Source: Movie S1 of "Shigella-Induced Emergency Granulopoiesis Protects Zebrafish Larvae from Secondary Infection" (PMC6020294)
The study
The authors inject zebrafish larvae with the bacterium Shigella flexneri and study how neutrophils and blood stem cells respond. Larvae at this age have no adaptive immunity.

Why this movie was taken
It is part of the basic description of the infection model. One living, anaesthetised lyz::dsRed larva was injected at 2 days post-fertilization in the hindbrain ventricle with a low dose (500 to 2,000 CFU) of GFP-expressing S. flexneri M90T, and the infection site was filmed by fluorescence stereomicroscopy (z-stacks). Red: neutrophils (dsRed). Green: bacteria (GFP); the broad, dim green area at the bottom is not explained in the paper. Panels, judged from the frames, left to right: transmitted light with both colours, green only, red only, green and red merged. The printed clock, in minutes post-infection (MPI), runs from 60 to 885; 56 frames fit the 15-min interval in the methods, although the caption says 5 min from 24 h. No scale bar is visible.

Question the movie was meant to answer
How do neutrophils and bacteria behave at the infection site over time?

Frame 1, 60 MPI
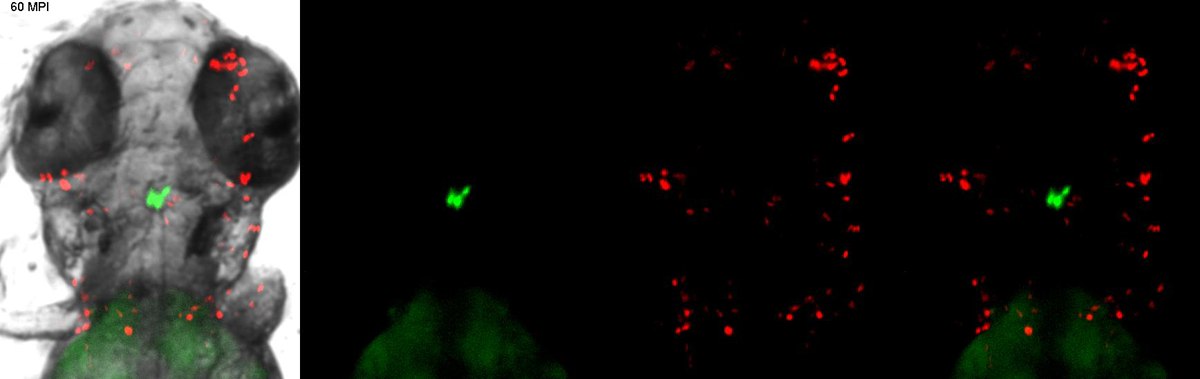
This is innate defence against a bacterial inoculum in a confined space. The hindbrain ventricle is a fluid-filled brain cavity that normally holds few leukocytes, so neutrophils must migrate in through surrounding tissue. At this age they come from early embryonic myelopoiesis, with blood stem cells only beginning to contribute, and no adaptive immunity can help. In zebrafish and other vertebrates, bacterial products and tissue damage induce chemokines and other attractants that guide neutrophils, which engulf bacteria and kill them with oxidants and granule proteins. Shigella can multiply and resist or kill phagocytes, so the movie tests whether recruitment outpaces bacterial growth. Macrophages also take part but are not specifically labelled here.

At 60 MPI, the bacteria form one compact GFP-positive mass at the midline between the ears, with no visible spread. Most lyz::dsRed neutrophils are still dispersed around the eyes, along the sides of the head and over the anterior yolk. Only a few dim cells lie beside the bacteria, so recruitment is probably just beginning, though a single frame cannot separate arriving cells from residents. The needle wound could also attract them, and this larva has no mock-injected comparison. The broad dim GFP-channel signal fills the yolk region and is probably autofluorescence rather than infection.

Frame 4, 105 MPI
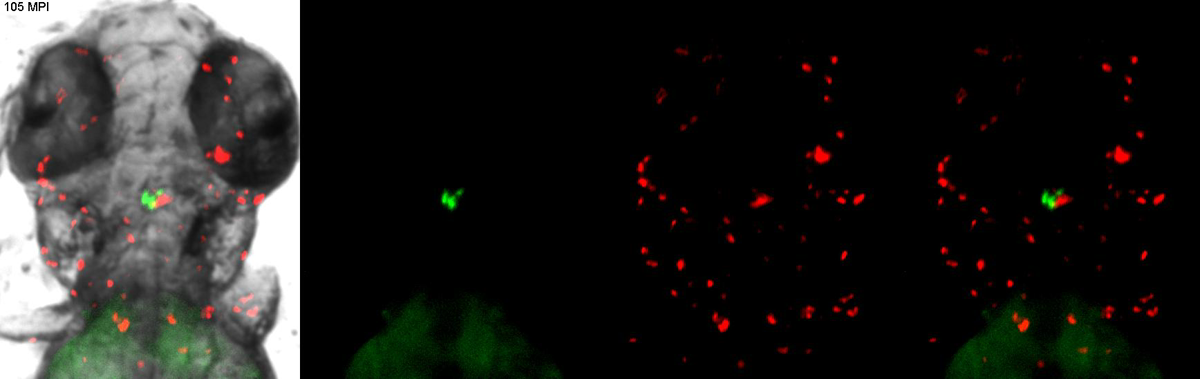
Neutrophil recruitment has progressed to contact with the bacteria. Through 90 MPI only a few small or dim lyz::dsRed cells touch or lie near the mass. By 105 MPI a much larger, brighter neutrophil patch is pressed against one flank and overlaps its edge. That patch covers about five times the area of a typical single cell, so several cells probably gathered within 15 minutes. In other zebrafish wounds and infections, early neutrophils release signals such as LTB4 that draw in more; that relay could operate here, but it is not shown.

More neutrophils now also lie between the ears and over the hindbrain, while the group at the front of one eye has thinned, consistent with wider mobilisation. Cells cannot be tracked individually at this interval, and a second cluster behind that eye shows that not all movement converges on the bacteria.

The GFP-positive mass remains compact but has lost about 30% of its signal, so there is no sign of net outgrowth. Two-thirds of that loss comes by 90 MPI, when neutrophils barely overlap the mass and the yolk signal is unchanged, so neither covering by neutrophils nor a general dimming explains it. Unlabelled macrophages could be acting first, and neutrophil oxidants can kill bacteria without contact in another zebrafish infection (PMC6049935). Bleaching or compaction could also contribute, and overlap in projection does not prove engulfment.

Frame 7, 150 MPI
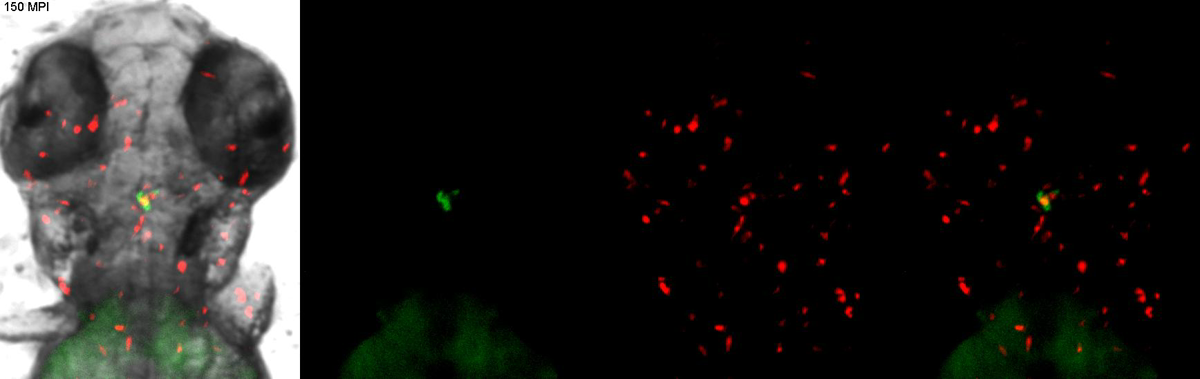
Neutrophils are engaging the bacteria dynamically, with contacts that form and rearrange within 15 minutes. The flank patch seen at 105 MPI is gone by 120 MPI, when lyz::dsRed cells are strung out just behind the bacteria. A bright group overlaps the rear of the mass at 135 MPI with a tail of cells to one side, and by 150 MPI that tail has dispersed while signal overlaps the centre of the mass. Elongated cells behind it suggest polarised crawling, although their direction is unresolved. The 105 MPI patch was therefore a transient gathering, not the start of steady accumulation.

Clusters also come and go near the eye and pectoral fin, so some of this movement is probably general patrolling. The deeper overlap could reflect uptake, or neutrophils lying above or below the bacteria.

The bacteria stay confined, but their GFP signal falls by more than 40% in this interval, to about 40% of its level at 60 MPI, while the yolk dims much less. The mass also comes apart: the neck joining a short forward arm to the main body thins on the flank where neutrophils gathered at 105 MPI, and a neutrophil lies beside it at 150 MPI. Local uptake and killing could erode it there, but bleaching of GFP or shifting of loose bacteria could contribute.

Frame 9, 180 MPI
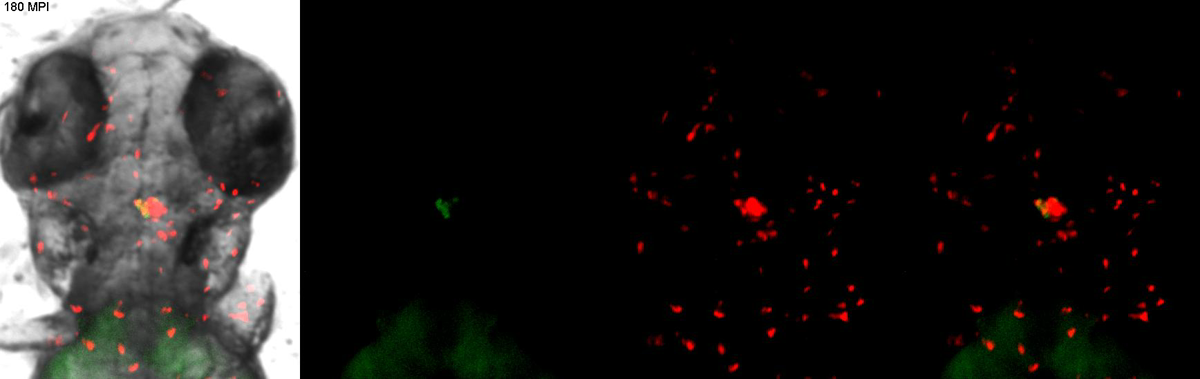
Neutrophils are now clustering at the infection in a swarm-like way, on a larger scale than the transient patch at 105 MPI. At 165 MPI, several separate lyz::dsRed cells surround and overlap the bacteria, with others between them and the nearby eye and ear. By 180 MPI, a large, bright aggregate abuts and partly covers one flank, with a smaller group just behind it. The aggregate is too large for one neutrophil and forms within 15 minutes, so nearby cells probably converged and packed together. In other zebrafish studies, LTB4 relay and signals from dying pioneer neutrophils drive such swarms; neither is visible here. Many neutrophils remain elsewhere, so recruitment is local and partial.

The GFP-positive mass keeps its position and rough outline but is dimmer, and neutrophil signal now overlaps most of it. Killing or GFP quenching in acidic phagosomes could explain this, as could bleaching or masking. The bacteria show no spread, but clearance is not established.

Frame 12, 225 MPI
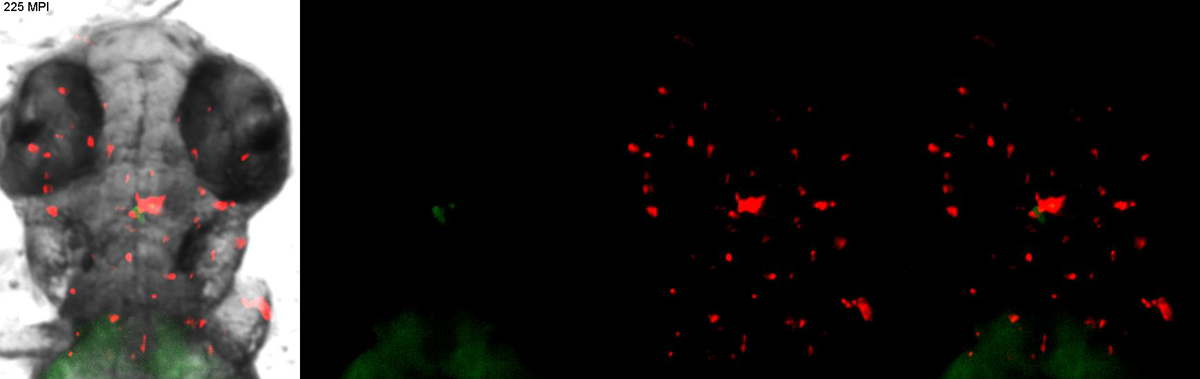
The neutrophil swarm has become a sustained cluster: the large lyz::dsRed aggregate stays beside the bacteria for 45 minutes, whereas the 105 MPI patch was gone within 15. It is compact and rounded at 195 MPI, then turns angular, and by 225 MPI is broader with pointed extensions. Its cells are therefore probably still crawling, joining or leaving, though individual exchange is unresolved. The smaller group behind it has mostly dispersed by 210 MPI, perhaps by joining the swarm or moving away. Temporary clusters behind the eye and at the pectoral fin show that neutrophils also gather elsewhere.

The main bacterial mass falls to about 15% of its GFP at 60 MPI by 210 MPI, then holds at 225 MPI. Neutrophil overlap drops by about half over this time, yet the uncovered bacteria do not brighten, so masking is an unlikely explanation. Killing or phagosomal quenching fits, though bleaching remains possible. A small separate GFP-positive spot overlaps the aggregate. It is the remnant of the arm that was still joined to the mass at 105 MPI, not a new focus or newly spread bacteria, and the swarm has formed over it. Those bacteria could be engulfed, but projection cannot prove uptake.

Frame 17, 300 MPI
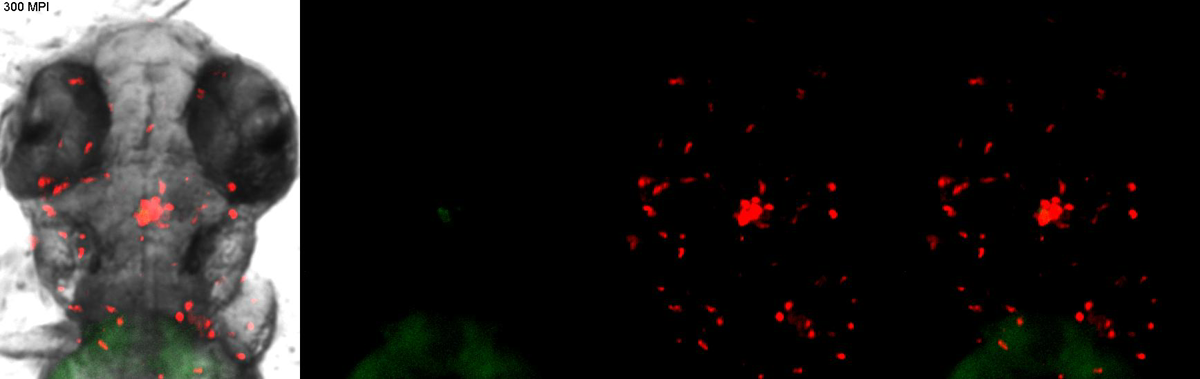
The neutrophil swarm has shifted from beside the bacteria to on top of them, and it now persists there. By 240 MPI the lyz::dsRed aggregate stretches across the bacterial mass, and by 255 MPI it covers the mass in projection and is elongated along the midline. At 270 MPI, separate cells lie just in front of a compact core. By 285 MPI most of that group is gone and the core is lobed, so some cells probably joined it, though others may have left. At 300 MPI the lobed edge suggests many packed neutrophils, with a few loose cells nearby. Cells probably still exchange while attractants from bacteria or damaged cells, or neutrophil relay signals, hold the cluster in place.

The bacterial GFP stays confined and changes little from 225 to 270 MPI, although overlap becomes almost complete, so covering by neutrophils does not itself hide much signal. It then falls to about 9% of its starting level by 300 MPI. The loss is slower than in the first two and a half hours, which could mean that the easily killed bacteria have gone; bleaching remains possible and uptake is unresolved. The pectoral-fin cluster had dispersed by 240 MPI, but by 285 MPI neutrophils gather behind one eye and at the base of that fin, so clustering is still not confined to the infection.

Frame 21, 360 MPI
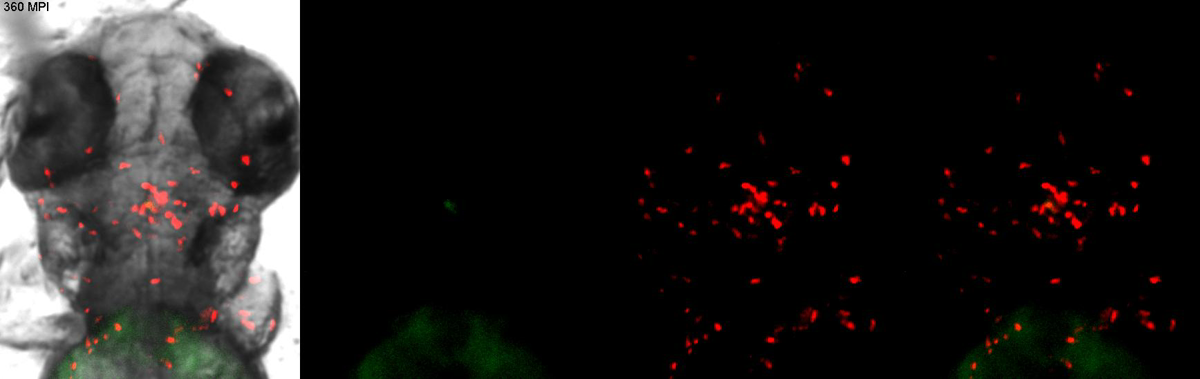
The neutrophil swarm is loosening into a more open group while the site stays heavily populated. The compact lyz::dsRed aggregate shrinks by 315 MPI, uncovering GFP-positive bacteria at its edge, and by 330 MPI it has split into separate cells and small groups spread along the midline. An elongated cluster flanks the bacteria at 345 MPI. By 360 MPI a branched core touches them, ringed by many single cells. Weaker attractant signals as bacteria decline could explain the loosening. Receptor desensitisation is a poorer fit, because in mice it limits swarm growth by arresting neutrophils, which stabilises their clusters (PMC8648768). Neutrophils are not simply leaving: the hindbrain stays crowded while the cluster behind one eye disperses after 315 MPI, so some of those cells may have moved in.

The bacteria shrink to a small, confined spot, often overlapped by neutrophils, which fits containment and perhaps uptake. The spot halves in brightness at 345 MPI and partly recovers at 360 MPI, and the yolk dims and recovers with it as something out of focus drifts over the head. Part of this flicker is therefore optical, and clearance is incomplete.

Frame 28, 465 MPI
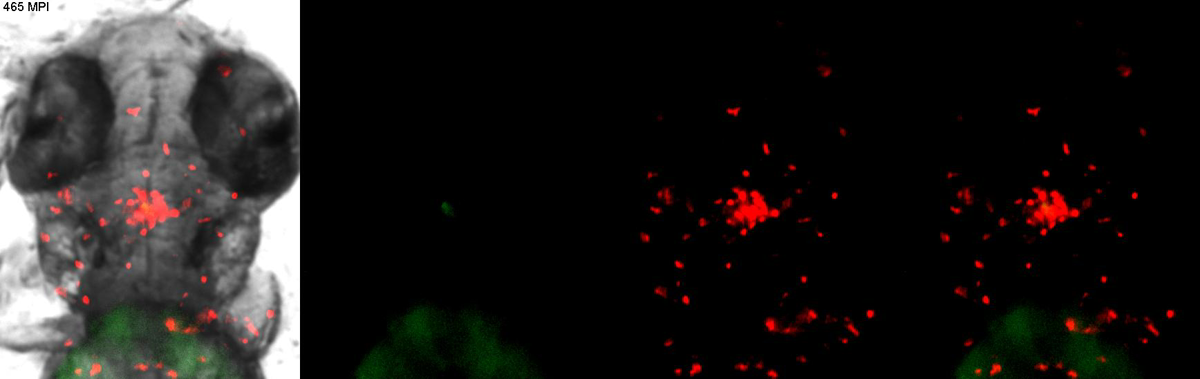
The neutrophil swarm re-forms, so the loosening at 360 MPI was a fluctuation rather than the start of dispersal. By 375 MPI, lyz::dsRed cells pack beside the bacteria. The core then changes shape repeatedly, and by 465 MPI it is a broad, lobed aggregate over them, the largest so far, with single cells at its rim. This suggests renewed rounds of recruitment while attractants persist; neutrophil clusters at zebrafish tail wounds can also dissipate and re-form (PMC8298094).

One supply route may run along the brain midline: neutrophils gather ahead of the hindbrain at 420 MPI and form an elongated, head-to-tail line at 450 MPI. That line has largely gone by 465 MPI, as the swarm broadens. Its cells probably joined, though their direction cannot be resolved. A cluster behind the eye at 450 MPI also thins.

The bacteria remain a small, confined GFP-positive spot. It fades to about 2% of its starting signal by 405 MPI, then brightens fourfold at 420 MPI, as the yolk also brightens and the object drifting over the head clears. That is too fast for bacterial growth, so the dip was largely optical. From 420 to 465 MPI the spot holds about the level seen at 300 to 330 MPI, so the bacteria are contained without outgrowth but clearance has slowed. Uptake remains unproven.

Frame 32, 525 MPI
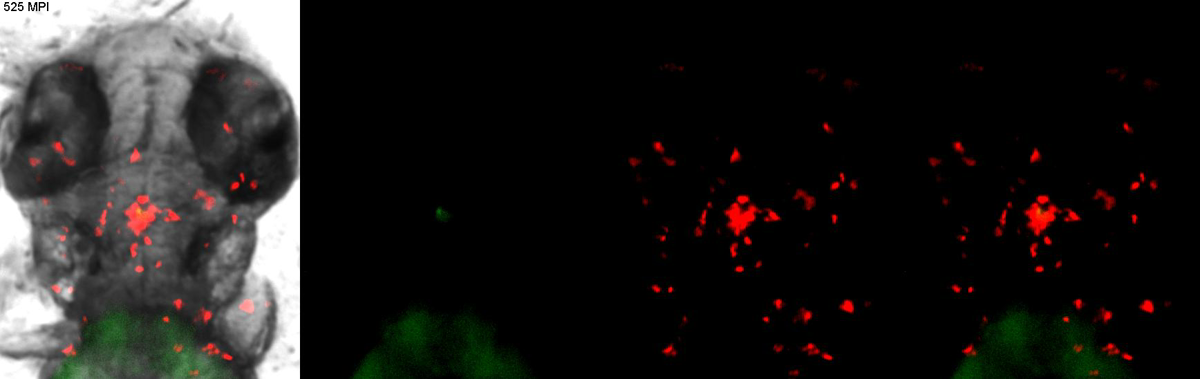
The neutrophil swarm is holding a dynamic steady state: its core stays on the bacteria while its edges loosen and repack. The broad lyz::dsRed aggregate becomes irregular at 480 MPI, then partly opens at 495 MPI into rounded, separately visible cells along one side. By 510 MPI those cells are mostly gone from that flank and the core is compact. They probably joined it, though some may have left. At 525 MPI the core is broader and jagged again, with an elongated cell or small group at one side.

Neutrophils also appear along the midline behind the swarm from 495 MPI, in a stretch nearly empty at 465 MPI. They could be arriving from the rear or leaving; neutrophils do reverse-migrate from wounds in other zebrafish studies, but direction is unresolved here.

The bacteria persist as a small GFP-positive spot within the swarm, without spread or clear further loss. This remnant may keep attracting neutrophils, although signals from the neutrophils themselves or damaged tissue could also sustain the swarm. GFP alone cannot show whether the bacteria are alive.

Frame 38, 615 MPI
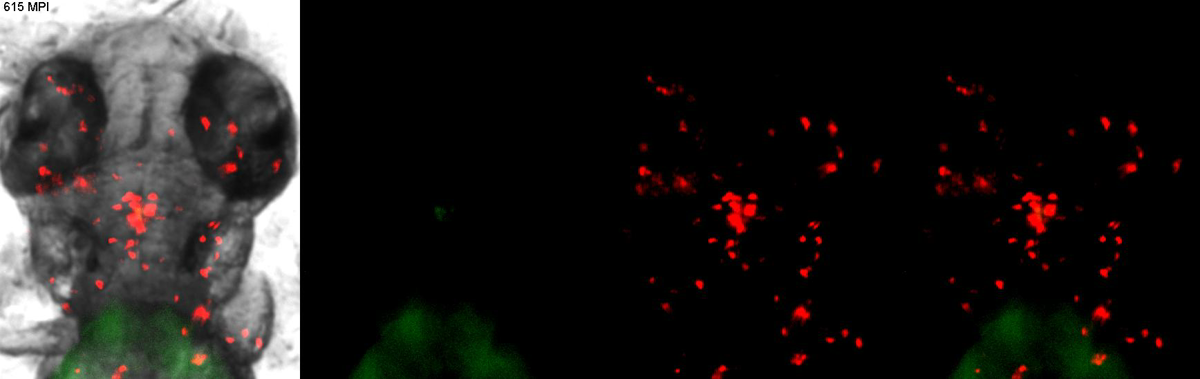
The neutrophil swarm keeps its hold on the bacteria but becomes less tightly packed, so more of its members are visible as individuals. At 540 MPI the lyz::dsRed core is dense and ringed by satellite cells, and most of the midline trail seen behind it at 525 MPI has gone, probably partly into the swarm. From 570 MPI the core stretches forward along the midline. Slender cells fan from its front at 585 MPI, and by 600 MPI it is a narrow column. At 615 MPI it is shorter and lobed, with loose cells behind it. Neutrophils are probably crawling in and out along the midline, but net departure is not shown, and the similar loosening at 360 MPI reversed.

Other neutrophils form a line beside one ear from 570 MPI, perhaps following a vessel or tissue boundary, and diffuse groups gather behind the opposite eye and at the base of one pectoral fin from 555 MPI. The swarm still does not capture every mobile cell.

The bacterial GFP stays confined but drops by about 40% between 555 and 570 MPI, while the yolk signal is steady, then holds through 615 MPI. Killing or quenching of part of the remnant would fit such a step and could weaken attractant signals. A local focus change could also produce it, and a continuing decline is not shown.

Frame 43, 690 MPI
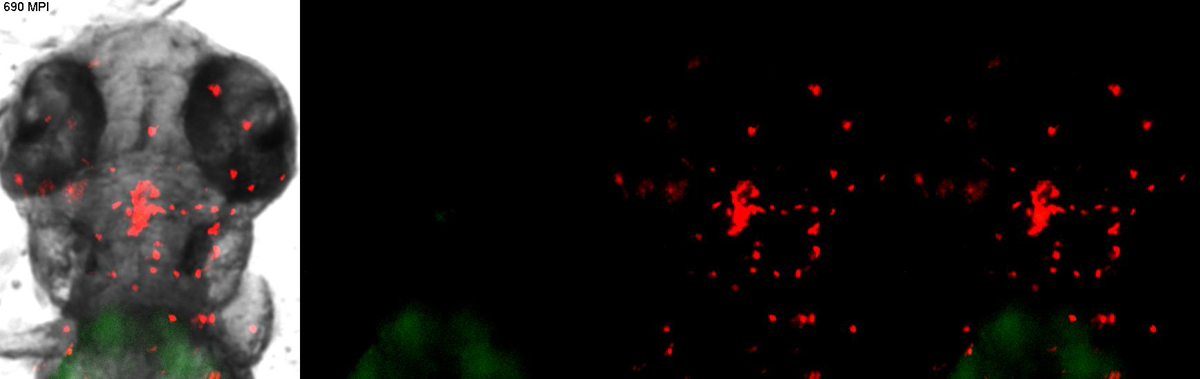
The neutrophil swarm keeps cycling between packing and loosening while the bacterial signal dims again. The lyz::dsRed core is dense with a forward column at 630 MPI, lobed at 645 and elongated again at 660. It opens at 675 into a smaller core ringed by separate cells, then by 690 MPI is a continuous, curved cluster again. Its cells probably crawl out and back within 15 minutes, so the loosening is again not lasting dispersal.

At 690 MPI single neutrophils form a row from the swarm toward one ear, meeting the line of cells beside that ear. The opposite side has far fewer. This suggests a shared lateral path, perhaps along a vessel or tissue boundary, but whether cells are arriving or leaving is unresolved.

The bacterial GFP falls by about 60% from 615 MPI, to some 3% of its starting level at 690 MPI, but a small compact spot remains. The yolk dims by about a fifth over the same time, so illumination or focus explains part of the fall, and the similar dip at 405 MPI reversed. The rest fits killing or phagosomal quenching, though bleaching remains possible. The swarm's persistence suggests that remaining bacteria, debris or neutrophil signals still hold it there.

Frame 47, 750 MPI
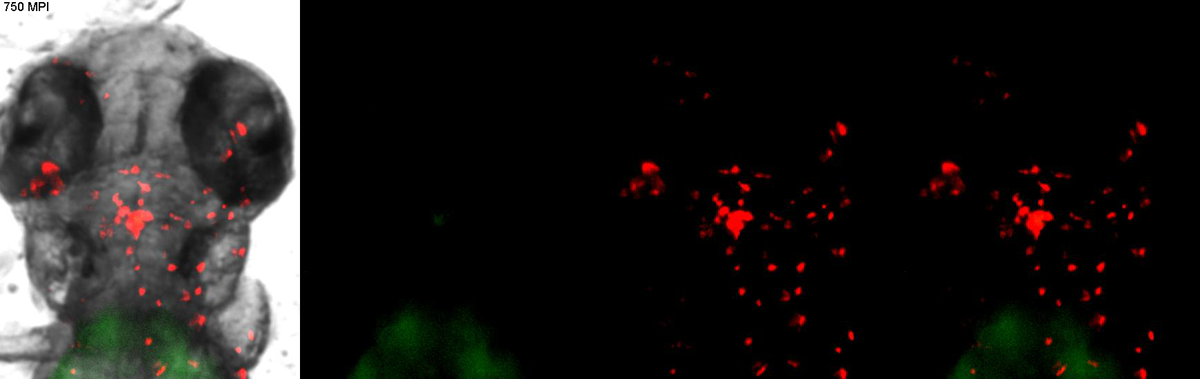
The neutrophil swarm is still anchored on the bacterial remnant, but more of its cells now sit as individuals around a smaller core. The lyz::dsRed cluster is branched at 705 MPI and has a forward column at 720. By 735 MPI it is a narrow core ringed by rounded, separate cells, and by 750 it is a compact core with cells budding from one flank and a few loose ones ahead. Weaker attractant signals could loosen the packing, but earlier openings reversed, so this is not yet resolution.

The row of neutrophils toward one ear has gone by 705 MPI. From 720 MPI, cells are instead scattered between the swarm, that ear and the rear of the head, which argues against a fixed narrow path. Whether they are arriving or leaving remains unresolved. Behind the opposite eye, a cluster gathers by 720, loosens at 735 and re-forms at 750, so gathering also occurs away from visible bacteria.

A faint, confined GFP-positive spot persists, so clearance is incomplete, although GFP does not establish bacterial viability.

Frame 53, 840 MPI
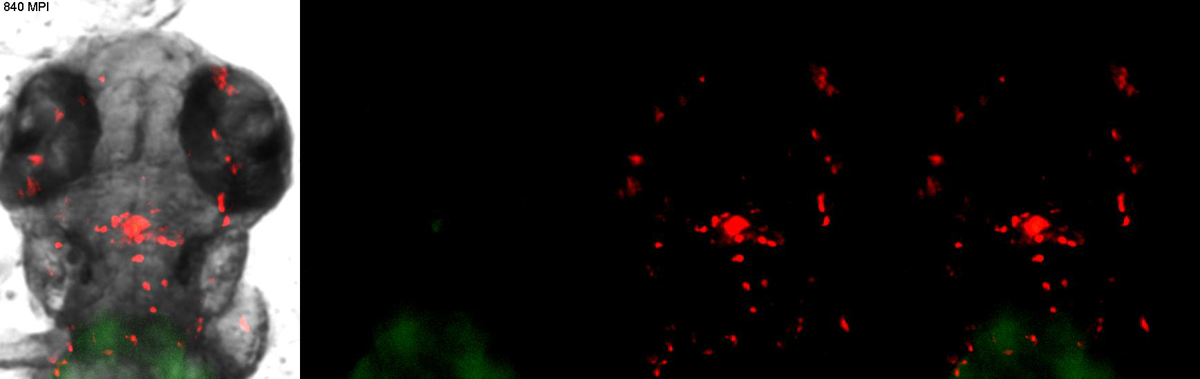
The neutrophil swarm goes through another full cycle of opening and repacking, again without dispersing. By 780 MPI the lyz::dsRed core has broken up into many separately visible cells. They then pack into an elongated cluster at 795 and a dense, angular core at 810 MPI, leaving fewer loose cells around it, so many of them probably rejoined. The core stretches along the midline at 825 MPI. By 840 MPI it is smaller, with individual cells strung out to both sides across the hindbrain and few ahead. Cells can therefore rearrange sideways as well as along the midline, perhaps within the ventricle, though direction is unresolved.

The scatter between the swarm and one ear has thinned by 840 MPI, while cells line the inner edge of the nearby eye; a cluster behind that eye at 825 MPI lasts only one frame.

The faint bacterial GFP flickers but persists under the core, with no clear further loss. This remnant could still anchor the swarm, though host signals could do so too; bacterial viability and uptake remain unproven.

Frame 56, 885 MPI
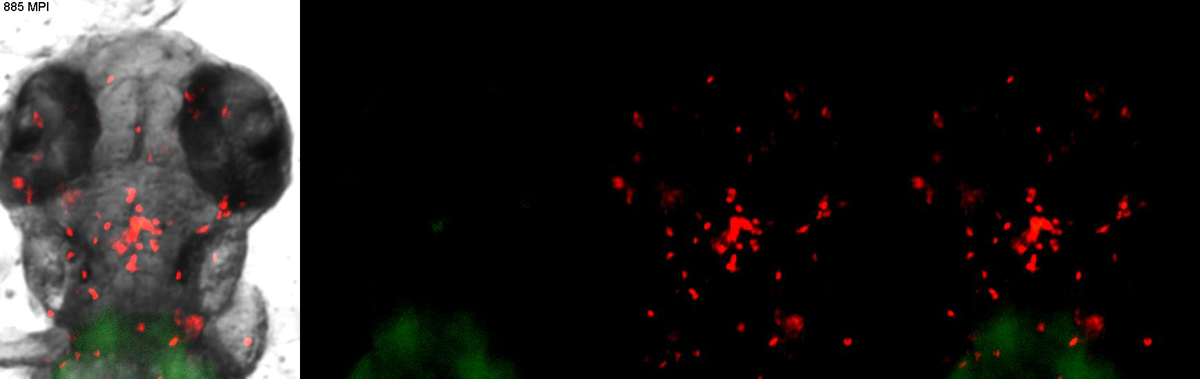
The neutrophil swarm ends the recording still active and centred on the bacterial remnant, so the response has reached containment rather than visible resolution. The sideways strings of lyz::dsRed cells have gone by 855 MPI, when the core is dense and triangular; some probably rejoined it, while others may be among the cells now scattered around it. The core sends out blunt arms at 870 MPI, and by 885 MPI it is narrow and branched, with separate cells ahead, beside and behind. This resembles earlier openings that reversed, so the final loosening cannot be read as dispersal.

Neutrophils also gather elsewhere: a diffuse group appears near one pectoral fin at 870 MPI and is smaller and more compact at 885, while the group at the opposite eye breaks up. Neither site has visible bacteria, so local tissue cues or patrolling are plausible.

The GFP spot persists without spread and about doubles in brightness at 870 MPI, staying there at 885. It returns to roughly its level at 600 to 645 MPI, so the fainter signal in between did not mark lasting clearance. A doubling in one 15-minute step is too fast for growth alone, so focus probably contributes; modest regrowth cannot be excluded. Phagocyte killing probably helped the large early fall, but bleaching, quenching and unlabelled macrophages leave the neutrophils' own contribution unresolved.

